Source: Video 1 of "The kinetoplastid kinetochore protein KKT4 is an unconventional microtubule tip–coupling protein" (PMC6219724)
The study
Kinetochores link chromosomes to spindle microtubules. The authors ask whether KKT4, a kinetochore protein of the parasite Trypanosoma brucei, interacts with microtubules, using purified proteins, a laser trap and trypanosome cells.

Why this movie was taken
It is part of the purified-protein tests; no cells are present. Microtubule extensions were grown from stabilised (GMPCPP) seeds fixed to a coverslip, with free tubulin and 3.5 nM KKT4. Buffer without tubulin, still with 3.5 nM KKT4, was then washed in to promote microtubule disassembly. Imaging is by two-colour TIRF microscopy, which shows only what lies near the coverslip. Magenta: microtubule. Green: full-length wild-type KKT4 labelled with a SNAP 549 dye. One merged panel; the seed is not labelled in the frames. Printed clock (min:s) runs from 00:00 to 00:56, 285 frames, about 0.2 s apart. Scale bar 3 µm.

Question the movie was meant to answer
Where are the KKT4 particles relative to the microtubule over time, and what, if anything, happens to them if the microtubule changes length?

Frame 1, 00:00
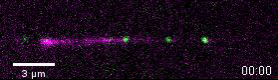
This is a two-component system: one dynamic microtubule and the kinetochore protein KKT4. Tubulin dimers add to a microtubule end carrying GTP, and the GTP is hydrolysed soon after they join the lattice. The GDP lattice behind is strained and held together by a stabilising cap. With free tubulin washed out, the cap cannot be renewed, so the extension should shorten from its tip as protofilaments peel outward, while the GMPCPP seed, which hydrolyses very slowly, should persist. In cells, kinetochores must hold on to such shrinking ends to move chromosomes. The test is whether KKT4 alone stays put, falls off or travels with the tip.

At this moment the extension still appears long. The tubulin signal is strongest at one end, probably at or near the anchored seed, and is clear for about 6 µm. Beyond that it is faint, perhaps because the untethered lattice rises out of the thin TIRF layer. Three compact KKT4 particles lie in line with the microtubule, about 6, 9 and 12 µm from the bright end, which suggests that the filament reaches at least the outermost one. That particle may mark the tip, but the tip itself is not resolved. A weaker KKT4 signal lies just past the bright end. One frame cannot show whether shortening has begun or how many molecules each particle holds.

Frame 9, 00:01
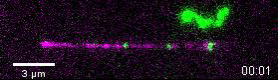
The microtubule has not measurably shortened. Its extension is flexing in and out of the TIRF layer, and this briefly revealed lattice continuing about 2.5 µm past the outermost KKT4 particle, to roughly 14.5 µm from the bright end. This corrects my earlier suggestion: the outermost particle does not mark the tip but sits on the lattice behind it. The distal stretch then faded again within about half a second, much faster than microtubules usually depolymerise, so it probably swung away from the coverslip.

The two inner KKT4 particles held their positions, so KKT4 can stay on the lattice wall without a tip. The outermost wandered by a few tenths of a micrometre and moved sideways with the filament, as expected for a particle riding on a flexible, untethered stretch.

The large KKT4 signal beside the filament arrived abruptly and lies off the lattice; it is probably an aggregate drifting in solution, its shape smeared by motion.

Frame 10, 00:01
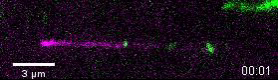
The extension is still flexing rather than measurably shortening. Tubulin beyond the inner KKT4 particle has faded almost to background, yet all three particles remain in line, at about 6, 9 and 12 µm from the bright end. Had the tip already passed them, the outer two should have been released or carried toward the seed, so the lattice beneath them is probably still there but higher in the TIRF field, where its weak signal is lost before that of the compact KKT4 particles.

The inner particle is fixed and sharp. The middle one is dimmer and blurred, and the outermost is smeared obliquely across the filament axis with little net movement along it. Motion that increases away from the bright end fits KKT4 riding on a filament anchored there, rather than sliding along the wall.

The large KKT4 mass has moved several micrometres away without taking any particle with it, which supports a freely drifting aggregate.

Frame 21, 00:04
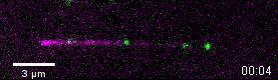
The middle KKT4 particle slid along the lattice away from the anchored end. Its distance from the bright end rose from about 9.3 to 10.4 µm by roughly 00:02-00:03, then stayed nearly constant. The inner and outermost particles kept their positions near 6 and 12 µm, so bending or tilting of the whole filament cannot explain the change. This corrects my reading that the particles only ride on the flexing filament: KKT4 can also move along the wall. The movement is probably diffusion, although buffer flow could have pushed the particle. A shrinking tip would carry it the opposite way.

The overhang beyond the outermost particle has probably begun to depolymerise. Each time it could be traced, it ended closer in: about 13.5 µm from the bright end at 00:02, then only slightly beyond the particle at 00:03, when the lattice up to it was again well in view. That is a loss of roughly 0.7 µm/s since lattice was seen at about 14.5 µm, a normal depolymerisation speed, though tilting could exaggerate it. The tip has not yet reached the outermost particle, which is now rounder and steadier, consistent with less swinging there.

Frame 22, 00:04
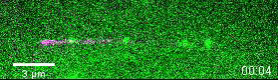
Neither the microtubule nor its bound KKT4 changed measurably. The three KKT4 particles remain about 6, 10.5 and 12 µm from the bright end, so the middle one has paused after its slide and no shrinking tip has yet reached the outermost. Tubulin is still traceable to about the inner particle; the lattice beyond is too faint to place the tip.

A weaker KKT4 signal about 2 µm from the bright end overlaps the filament at both moments, so a small amount of KKT4 is probably bound on the proximal lattice too.

The sudden field-wide rise in the KKT4 channel is not a wave of binding: it covers bare coverslip as much as filament, and the particles do not grow with it. It is probably stray light or out-of-focus fluorescence, perhaps during the wash. It lowers contrast, so the paler tubulin here should not be read as lattice loss.

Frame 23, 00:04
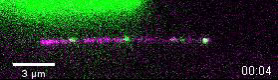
The extension has swung back close to the coverslip, and its lattice now ends at or just beyond the outermost KKT4 particle. Tubulin can be followed, patchily, from the bright end past all the KKT4 particles to about 12 µm, with none visible where lattice reached 14.5 µm at the start. With the distal stretch this well in view, loss of the overhang by depolymerisation is now more likely than tilting out of the TIRF layer.

The outermost KKT4 particle, compact and overlapping tubulin, is therefore probably at or very near the tip. It lies perhaps 0.2 µm closer to the bright end, too little to separate tip-driven movement from bending. The inner particles stay near 6 and 10.3 µm, and the KKT4 at about 2.3 µm is now distinct, confirming binding on the proximal lattice.

A large KKT4 mass, probably an aggregate, has appeared beside the filament; its out-of-focus approach may explain the field-wide glow better than stray light.

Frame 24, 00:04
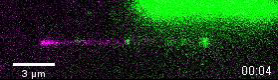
The extension has swung away from the coverslip again rather than shortened. Tubulin beyond the inner KKT4 particle, traceable to about 12 µm a moment ago, is now near background, yet the outer particles are still in line at about 10 and 12 µm. Losing some 6 µm of lattice in under a second would be far faster than microtubules usually depolymerise, and should have released those particles or carried them inward. The outermost is broader and less sharp, as expected if its stretch of lattice is swinging. The tip therefore probably remains near it, though it cannot be placed here.

The large KKT4 mass has swept several micrometres toward the distal end, and its glow moved with it, which supports an aggregate as the source of the earlier field-wide rise. Whether flow or drift carried it, the filament-bound particles did not follow. KKT4 is thus held on the lattice firmly enough not to be swept along over this interval.

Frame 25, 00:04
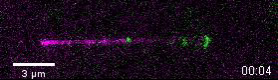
The microtubule has not measurably shortened, and its bound KKT4 has stayed in place. Tubulin is again visible beyond the inner KKT4 particle, clearly to about 8 µm from the bright end and in faint patches toward the outermost particle. Regrowth within a fraction of a second, with free tubulin washed out, is not plausible, so this lattice must have been there all along, hidden by tilting out of the TIRF layer and by the glow.

The three KKT4 particles remain near 6, 10.3 and 12 µm. The outermost is now drawn out across the filament axis while the inner one stays compact, as expected if the far, untethered stretch is swinging sideways during the exposure.

The large KKT4 mass has left together with its glow, confirming it as the source. The weak KKT4 at about 2.3 µm is no longer distinct; it may have detached, or be masked by the stronger tubulin signal there.

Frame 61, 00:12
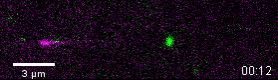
The microtubule is now shortening, and KKT4 travels with its retreating tip. From about 00:06 the outermost KKT4 particle moved from 11.8 µm toward the bright end at roughly 0.8 µm/s, while the middle one stayed near 10.4 µm, and by 00:07-00:08 they had merged. At 00:09, with the lattice well in view, tubulin ended at the combined particle near 9.9 µm. The tip therefore seems to have gathered wall-bound KKT4 as it passed. Buffer flow alone would not readily move one particle and spare its neighbour.

After the merger the tip slowed to about 0.4 µm/s, reached about 9.3 µm near 00:10-00:11 and then paused. The slowing could reflect the larger KKT4 load or chance variation in the lattice. KKT4 may diffuse ahead of the lost lattice or be pushed by peeling protofilaments; the movie cannot distinguish these. The tip particle's greater brightness, about 1.6 times that before the merger, fits two particles combining.

The inner particle at 6 µm faded out by 00:08, before the tip arrived and just as a loose KKT4 mass swept along the filament past it. It was probably dislodged, although bleaching or a rapid slide is possible. At 00:09 two weaker KKT4 particles lay on the wall, near 4.8 and 2.7 µm, and both slid inward by more than 1 µm within a second, showing that wall-bound KKT4 can be highly mobile.

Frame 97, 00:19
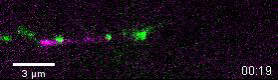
The microtubule kept shortening after its brief pause, and KKT4 stayed with the retreating end. The tip particle moved from about 9.3 to 7.3 µm from the bright end, steadily inward at roughly 0.3 µm/s. At 00:16 tubulin ran almost up to it with none visible beyond, placing it at the tip. At 00:14 it shifted sideways as the lattice bent toward it, then returned, so it swings with the filament while being carried along it. KKT4 thus repeatedly renews its grip as the subunits beneath it are lost.

KKT4 on the wall behaves differently. One particle, bright near the bright end from 00:12, drifted outward from about 0.6 to 1.4 µm and partly back. Another, present from 00:15, wandered between about 4.6 and 5.1 µm, with a second particle briefly beside it near 5.4 µm at 00:17-00:18. These have probably bound from solution and diffuse. Their opposite or irregular movement argues against flow carrying the tip particle inward.

KKT4 also bound on the far side of the bright end, in line with the filament: one particle stayed about 0.7 µm beyond it for about a second at 00:15-00:16, and another lay 2.5-2.8 µm beyond it from 00:17. The microtubule therefore probably continues past the bright edge as a lattice with little or no label, which would fit the seed.

The diffuse KKT4 around the tip now may be a passing aggregate or motion blur, so its size does not prove accumulation.

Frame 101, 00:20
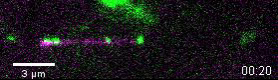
The microtubule end is still retreating slowly, and KKT4 stays on it. The tip particle is now about 7.2 µm from the bright end, roughly 0.1 µm further in. The earlier rate predicts about 0.2 µm over this short interval, a difference too small to call a pause. With the extension now lying close to the coverslip, tubulin runs continuously from the bright end up to this particle and not beyond, the clearest evidence here that KKT4 sits at the tip. The particle has become compact again, so the earlier diffuse halo was not lasting accumulation. Its brief stretching across the filament axis fits a swinging free end.

The wall-bound KKT4 near 4.9 µm stays ahead of the tip. As diffuse KKT4 passed the bright end, a particle appeared just outside the tubulin, about 0.3 µm beyond its edge. It held there for two frames, then KKT4 lay at about 0.2 and finally 0.5 µm inside the edge, next to the proximal particle. It probably bound from solution and then slid across the edge onto the labelled extension, so the edge seems to be no barrier and probably not a free end. Another KKT4 particle still lies about 2.2 µm beyond the edge on the same line. The large mass arriving beside the filament remains detached from it.

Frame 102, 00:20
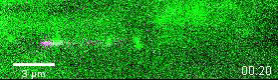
The microtubule end has not measurably retreated, and KKT4 is still attached to it. The tip particle lies about 7.0 µm from the bright end, at most 0.2 µm further in, and is now drawn out obliquely across the filament axis. That fits a free end swinging during the exposure better than a gain of protein. The wall-bound KKT4 has also stayed near 4.9 µm, so the tip has not reached it. KKT4 still overlaps the proximal lattice at about 1-1.5 µm, which supports binding there rather than a brief pass of diffuse protein.

The KKT4 background has risen over the whole field, bare coverslip included, as the large mass beside the filament gave way to a broad glow. As at 00:04, this is probably out-of-focus aggregate, not a wave of binding. Tubulin is now patchy, traceable to only about 5-6 µm, but the contrast is too poor to read this as lattice loss.

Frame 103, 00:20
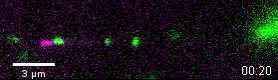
The microtubule end has at most edged inward, and KKT4 remains on it. The tip particle lies about 6.85 µm from the bright end, a shift of 0.1-0.2 µm that is within the swing of the free end. Together with the preceding small shifts it fits continued slow shortening rather than a halt. The wall-bound particle ahead of it is still near 4.9 µm. Tubulin is faintly traceable to about 4.5 µm; the distal lattice is probably dim because it is tilted away, since both particles stay in line.

The KKT4 on the proximal lattice is now a compact, bright particle at about 1.2-1.3 µm. It kept its place as the glow cleared, so it is stably bound there and not passing aggregate.

The glow cleared as a large KKT4 mass appeared well beyond the tip, supporting out-of-focus aggregate as its source. If this is the same mass, it travelled distally, as at 00:04. Any flow carrying it would oppose the tip particle's earlier inward movement, which favours transport by the shrinking end. The weak KKT4 patch beyond the tip lies off the filament axis, so it is probably unbound.

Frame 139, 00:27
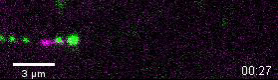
The microtubule is shortening faster, and KKT4 rides its retreating end while gathering more KKT4 from the wall. From 00:21 to 00:26 the tip particle ran from about 6.8 to 2.5 µm from the bright end at roughly 0.7 µm/s, more than twice the earlier rate, so KKT4 did not stall depolymerisation here. At 00:22 tubulin ran right up to it and not beyond. Over the last half second it has slowed sharply, near 2.4 µm.

The wall particle near 4.9 µm was gone by 00:22, before the tip reached that site, so it slid or detached. KKT4 that appeared near 3.3 µm at 00:21 stayed ahead of the tip, briefly splitting in two at 00:25, and was no longer separate after 00:26 as the tip particle became larger and brighter. That fits the tip sweeping it up. A loose KKT4 mass also touched the filament there for about two frames, but it was separate again as it left, so it need not explain the gain. The proximal particle wandered between about 0.7 and 1.7 µm, as expected for diffusion.

Up to three KKT4 particles now line up beyond the bright tubulin, on the far side from the tip. They moved both ways along the filament axis, and two met near 2 µm and then lay apart again. The bright tubulin keeps a sharp edge that has not moved since the start. It is therefore probably where the labelled extension begins, with the anchored seed, carrying little or no label, continuing beyond it and binding KKT4 too.

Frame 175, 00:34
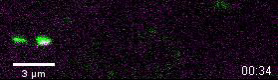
The microtubule keeps shortening, at roughly 0.3 µm/s, about half the preceding rate, and its tip carries KKT4 back into the strongly labelled tubulin. The tip particle moved from about 2.4 to 1.9 µm from the bright edge by 00:29-00:30, drawing up against the proximal wall particle near 1.4 µm. By 00:31-00:32 they were one compact particle, retreating to about 1.0 µm, with no tubulin visible beyond it. The tip thus probably collected this wall-bound KKT4 too, and the added protein did not stop depolymerisation. Another KKT4 particle wandered over the first 0.7 µm of tubulin at 00:28-00:29 and was then lost or swept up.

At 00:33 the KKT4 at the tip spread inward: a second signal lay over the bright tubulin, just ahead of the tip particle, and reached its inner edge, and the two now form one elongated patch there. The bright tubulin itself is shortening from the tip side, from about 2.7 to 0.8 µm, while its inner edge stays fixed. It is therefore the base of the unstable extension, not the GMPCPP seed, which probably begins at that edge.

Beyond the edge, KKT4 changed number and position between frames and is now a streak 1-2 µm away. That suggests fast diffusion on, or exchange with, the unlabelled lattice there.

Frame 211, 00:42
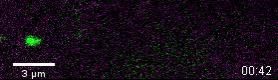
The labelled extension has now depolymerised completely, and KKT4 has been delivered to the place where it began. Its last 0.8 µm of tubulin was lost from the tip side by 00:38, while the inner edge never moved. Bleaching cannot explain this: tubulin next to that edge had dimmed by only about a fifth until the tip came near, then vanished within a few seconds. The main KKT4 particle covered the last tubulin as it disappeared and lay close to the edge at 00:38.

KKT4 was not released when the extension ran out. By 00:40 the main particle had moved a further 0.7 µm inward, past the edge, and a small KKT4 particle remained about 0.2 µm inside it, 0.6-0.8 µm behind the main one; the two now overlap. With no unstable lattice left to lose, this step is more likely diffusion on the GMPCPP seed than tip-driven transport, although no tubulin label confirms the seed.

The KKT4 already on the inner side drew closer and became weaker, and by 00:39 it adjoined the main particle. Merging or partial detachment would both fit. Faint KKT4 further along the same axis suggests that unlabelled lattice continues that way.

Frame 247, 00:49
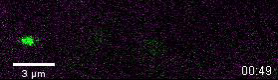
KKT4 stays bound where the labelled extension ended, and the microtubule shows no further shortening. The main KKT4 particle wandered back and forth between about 0.5 and 1.0 µm inward of the former tubulin edge, with a net change below 0.2 µm in 7 s. This confined wander fits diffusion on the anchored GMPCPP seed, which should be stable, although no label shows the seed itself.

The smaller KKT4 particle stayed separate on the outer side, 0.5-0.9 µm from the main one, until 00:45. It held 0.1-0.3 µm inside the former tubulin edge, so the seed probably ends there. By 00:46 the two had become one broad particle, which was compact at 00:48. As nothing indicates a moving tip, they probably met by diffusion, although detachment of the smaller one is possible.

Faint KKT4 came and went on the inner side along the same axis, consistent with brief binding to the seed. A diffuse mass passed at 00:43 without dislodging the bound protein.

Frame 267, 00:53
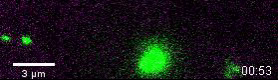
The KKT4 on the presumed seed has probably split, with one part moving further inward while the main particle stays put. A smaller KKT4 particle emerged as a shoulder on the main one at 00:51, then separated in the inward direction, widening the gap from about 0.5 to 1.5 µm by 00:53. The main particle only wandered by about 0.2-0.3 µm. A retreating end should have carried the outer particle inward too, so shortening does not explain the split.

The smaller particle moved inward at about 0.5 µm/s, probably by diffusion. Directed flow is unlikely to be the cause, because unbound masses passing the filament have mostly travelled the other way. It stayed on the filament axis, as did another KKT4 particle seen about 2 µm inward of the main one at 00:50-00:51, which supports lattice continuing on that side, although no tubulin is visible. It may instead have newly bound from solution. If it did split off, the merger at 00:46 was reversible rather than lasting.

The large KKT4 mass arriving by 00:53 is far from both particles and probably unbound aggregate.

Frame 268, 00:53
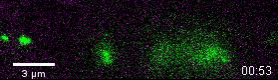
The KKT4 bound on the presumed seed has not measurably changed. Both particles shifted inward by 0.1-0.15 µm and their gap stayed near 1.4-1.5 µm. The interval is too short to tell whether the smaller particle's inward run has stopped. The main particle is slightly drawn out along the filament axis, which could be small movements on the lattice during the exposure or another partial split.

Beyond the seed, where the extension used to lie, the large KKT4 mass has given way to a broad, diffuse glow further out and a smaller, fuzzy patch nearer the bound particles. It may have left the TIRF layer or broken up, or other aggregates may have replaced it. The patch lies about 1 µm off the filament axis and is smeared, so it is probably unbound. Such rapid change in the unbound KKT4, while both bound particles stay put, argues that they are still held on a lattice, although no tubulin is visible and sticking to the coverslip remains possible.

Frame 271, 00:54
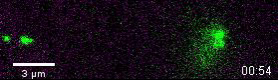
KKT4 stays bound on the presumed seed, and nothing suggests further shortening. Both KKT4 particles shifted outward together by about 0.1 µm, reversing the small inward shift just before, and their gap stayed near 1.4 µm. Shared back-and-forth movement of this size fits slight motion of a common support, or of the whole field, rather than a retreating tip. The smaller particle's inward run has at least paused.

The main particle is now drawn out on its outer side, with a weak shoulder about 0.3-0.4 µm from its centre. Some KKT4 may be diffusing outward on the remaining seed lattice, so the main particle need not sit at the seed's end, although blur could look similar.

The fuzzy KKT4 patch near the bound particles was gone within a fraction of a second, supporting my reading that it was unbound. Further out, KKT4 aggregate brightened, then dwindled to a smaller lobed mass, probably by moving through the TIRF layer, without disturbing the bound particles.

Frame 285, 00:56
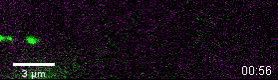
The KKT4 that the microtubule delivered is still bound and moves both ways, so it is probably diffusing on the remaining seed lattice rather than being carried by a shrinking tip. The main particle first moved inward by about 0.3 µm, while weak KKT4 stretched about 1 µm outward from it. It then shifted outward by about 0.7 µm into that stretch and became compact again as the extension faded. The outer limit of KKT4 stayed within 0.2 µm or so of the place where tubulin was last seen, so the lattice that still holds KKT4 probably ends there, as expected for the outer end of the GMPCPP seed. Regrowth is implausible with free tubulin washed out.

The smaller particle also shifted outward by about 0.2 µm, so part of the movement may be shared motion of the support. Their gap still narrowed to about 1 µm, then widened to about 1.6 µm, so they also moved independently.

A further KKT4 signal now lies about 0.6 µm inward on the same axis, fitting new binding or diffusion along the seed. The large aggregate left without dislodging bound KKT4.

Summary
Tubulin removal prevents a microtubule from renewing its stabilising cap, so its GDP lattice loses subunits from the tip. KKT4 bound the wall at several sites and stayed on the end as the lattice beneath it was lost. At 00:00, three KKT4 particles lay about 6, 9 and 12 µm from the brightest tubulin, with lattice reaching about 14.5 µm. That overhang was lost by 00:04. From about 00:06 to 00:35 the end carried KKT4 inward at 0.3-0.8 µm/s, with one clear pause near 00:11, and the tip particle apparently gathered wall-bound KKT4 on the way. The bright tubulin proved to be the base of the extension: its inner edge never moved, and it too shortened from the tip and was gone by 00:38. KKT4 also bound in line beyond that edge from early on, so the seed, with little or no label, probably lies there. After 00:38 the delivered KKT4 stayed on that axis, merging, probably splitting and moving both ways, which suggests diffusion on the seed.

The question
KKT4 particles sit on the microtubule wall and at its end. When the microtubule shortens, KKT4 at the end moves inward with it, through the whole labelled extension, rather than staying behind or being lost. The best frames are 00:09, 00:16, 00:20 and 00:22, where tubulin runs up to the outermost particle and not beyond. Flow does not explain it: neighbouring wall particles stayed put or moved otherwise, and unbound KKT4 masses mostly drifted the opposite way. After 00:38 no tubulin marks the lattice, so binding to the seed is inferred. Not all wall particles met the tip; some slid or vanished first, one at 00:07-00:08 just as a loose mass swept past it. Other passing masses left bound KKT4 in place. One microtubule without a KKT4-free control cannot show whether KKT4 changes the shortening rate or how it holds on.

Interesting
1. The tip gathers KKT4. The outer particles merged at 00:07-00:08, and further mergers probably followed by 00:27 and 00:31, while the tip particle grew more than twofold brighter. A shrinking end might thus concentrate kinetochore protein. Full-length KKT4 is itself thought to be a dimer of dimers [PMC8443799], and for the human kinetochore complex NDC80 several copies are needed to follow a shrinking end [PMC5940359]. I am fairly sure of the first merger, less of the others. Calibrated single-dye brightness and photobleaching steps would test it.

2. Wall-bound KKT4 varies in mobility. One particle stayed near 6 µm for several seconds, while others slid more than 1 µm in a second or wandered. One seemed to slide from the presumed seed onto the extension at 00:20. This could reflect different oligomer sizes or lattice defects. The variation is clear, its cause a guess. Tracking particles of known size on stabilised microtubules, with flow varied, would separate diffusion, size and flow.

3. Shortening slowed after the tip gained KKT4: from about 0.8 to 0.4 µm/s at 00:07, and from about 0.7 to 0.3 µm/s at 00:27. NDC80 oligomers slow shortening in other assays [PMC5940359]. But the 0.7 µm/s run itself came after the first merger, so load alone does not set the rate; lattice defects or surface contacts could also matter. I am moderately sure of the speed changes and unsure of the cause. Comparing many microtubules across KKT4 doses, including none, with a separately labelled seed, would test this.

